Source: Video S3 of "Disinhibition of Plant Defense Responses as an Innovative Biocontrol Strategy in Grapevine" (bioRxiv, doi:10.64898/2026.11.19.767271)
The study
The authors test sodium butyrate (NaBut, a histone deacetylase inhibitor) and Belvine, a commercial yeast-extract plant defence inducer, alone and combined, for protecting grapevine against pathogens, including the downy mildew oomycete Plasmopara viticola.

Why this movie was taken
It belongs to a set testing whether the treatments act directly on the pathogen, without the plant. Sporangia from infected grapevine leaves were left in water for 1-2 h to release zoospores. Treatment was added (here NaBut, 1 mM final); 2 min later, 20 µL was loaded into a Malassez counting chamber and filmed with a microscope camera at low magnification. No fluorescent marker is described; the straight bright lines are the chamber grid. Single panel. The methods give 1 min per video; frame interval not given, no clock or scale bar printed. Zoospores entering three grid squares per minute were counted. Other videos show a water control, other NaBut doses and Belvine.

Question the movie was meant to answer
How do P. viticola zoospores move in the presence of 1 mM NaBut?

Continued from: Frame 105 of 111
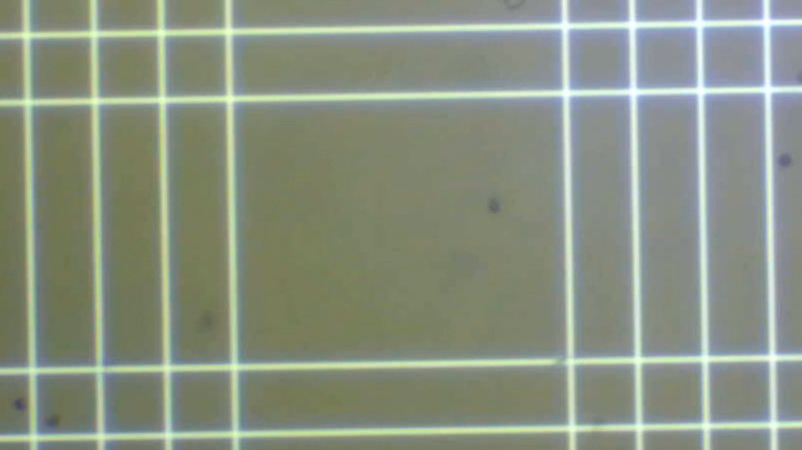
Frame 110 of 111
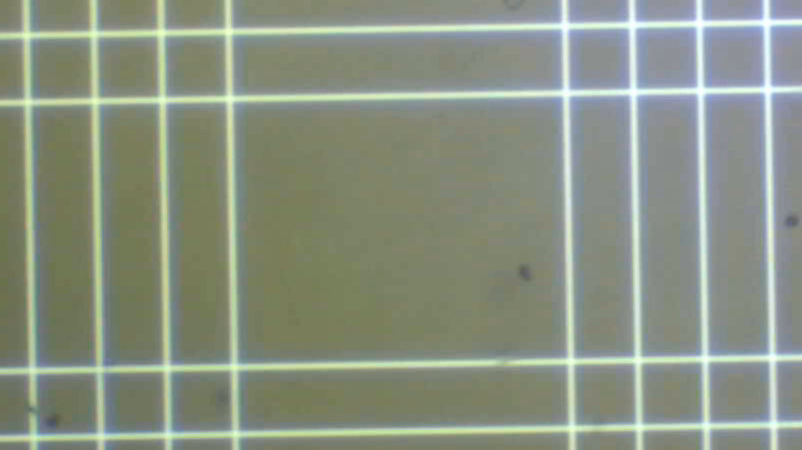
The *P. viticola* zoospore that had looped, and then twice stalled near the right-hand grid line, regains its pace under 1 mM NaBut, which makes lasting weak beating unlikely. It curves down to the line and away again, covering about 50 µm of path on the assumed scale and nearly matching the other swimmers, so its stalls were probably part of a prolonged turn.

The leftward swimmer reaches the left edge, and a cell then moves back in from there, down to the grid line and within about 18 µm of the immobile body. This is probably the same swimmer turning, although the edge cuts it off and a newcomer is possible. The body still does not shift.

The central and blurred left-hand cells descend about 55-58 µm, and the cell along the lower line glides about 43 µm. Their steps again vary together, so propulsion looks steady. Both swimming and steering thus persist to nearly the end of the clip. NaBut at 1 mM does not stop zoospores over this short exposure; a modest slowing or altered turning needs the water control.

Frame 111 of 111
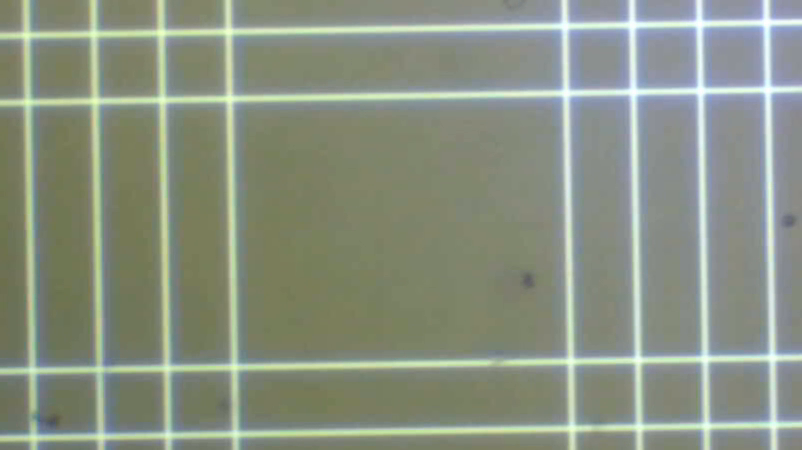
The *P. viticola* zoospores are still swimming when the clip ends under 1 mM NaBut. The central and blurred left-hand cells descend about 6-7 µm each on the assumed scale, and the cell along the lower grid line glides about 5 µm left. These steps are all short, which fits a brief frame interval better than a sudden joint loss of beating. The formerly looping cell near the right edge shifts only about 2 µm, perhaps another moment of turning.

The cell that came back in from the left edge closes about 8 µm on the immobile body and now almost touches it. The body does not shift. The clip stops before showing contact, attachment or passage at another depth, so attraction is not shown.

Over the clip, 1 mM NaBut leaves zoospores able to swim and steer. The typical step per frame, about 10 µm, is the same as in the study's water control, so if the frame intervals match there is no large slowing either. A small slowing or altered turning is not excluded, and later effects on encystment or germination are not tested here.

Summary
*Plasmopara viticola* zoospores are wall-less cells that normally swim with two dynein-driven flagella to reach stomata, where they encyst. Here, without the plant, the zoospores kept swimming under 1 mM NaBut through the whole clip. The interval is not given, so times are frame numbers. A full minute would imply only about 20 µm/s, against about 177 µm/s in running *Phytophthora parasitica* (PMC9068220), so the clip may be much shorter. At least six cells were moving by frame 6, and neighbours on opposite courses argued against drift. One swimmer reached a hollow outline, perhaps an emptied sporangium, by frame 6, paused there and swam off by frame 12. Cell numbers fell around frames 19-21 because swimmers left view, and newcomers replaced them later. Cells turned repeatedly: one reversed and sped up again by frame 35, an overlapping pair separated by frame 49, and one of that pair looped slowly over frames 57-85, ran on by frame 99, then turned again over frames 101-105. Straight swimmers still covered about 160-170 µm (assumed scale) over frames 71-99. One lower-left body never moved. Flagella were unresolved, so beating is inferred.

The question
Under 1 mM NaBut, zoospores swim in long, nearly straight or gently curved runs, broken in a few cells by slow turns, loops and reversals, after which they regain pace. Frames 1-6, 35-49 and 85-110 show sustained, independent swimming. The water control (Video S1) gives the same typical step, about 10.5 µm per frame against 10.4 µm here, while the 10 mM video (S5) drops to about 7 µm with several stationary cells. So 1 mM neither immobilises nor strongly slows zoospores; a difference of about 10% cannot be excluded because frame intervals are unknown and uneven here. Turning is more frequent here than in water, but most of it comes from two tracks and the ranges overlap, so no effect on turning is shown. Entry counts are also affected by turning, since one cell probably recrossed a line by frame 35.

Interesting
1. One zoospore swims at little more than half the others' pace while looping (frames 57-85), then recovers to about three quarters (85-99), stalls in a new turn (101-105) and nearly matches them again (105-110). This is probably flagellar reorientation: in *P. parasitica* the posterior flagellum stops while the anterior one turns the cell (PMC9068220). Movement in depth is possible. I am confident of the slowing, moderately of the cause. High-speed imaging of flagella and blinded tracking of turning rate across NaBut doses and water, with many more cells, would test it.

2. One body stays immobile from frame 1 to 111, while a swimmer passes about 15 µm away by frame 105 and a cell, probably the same one returning, comes almost into contact at the end. It may be a cyst, dead cell or attached zoospore; attraction is only speculation, and chance suffices. Wall and viability stains would identify it, and approach rates around cysts and beads would test attraction.

3. A swimmer turns beside one hollow outline (frames 6-11), but another passes straight over a second outline without slowing (frame 69). Contact could have triggered the first turn, or it was spontaneous; confidence is low. Counting turns near and far from such outlines, with and without NaBut, would distinguish them.

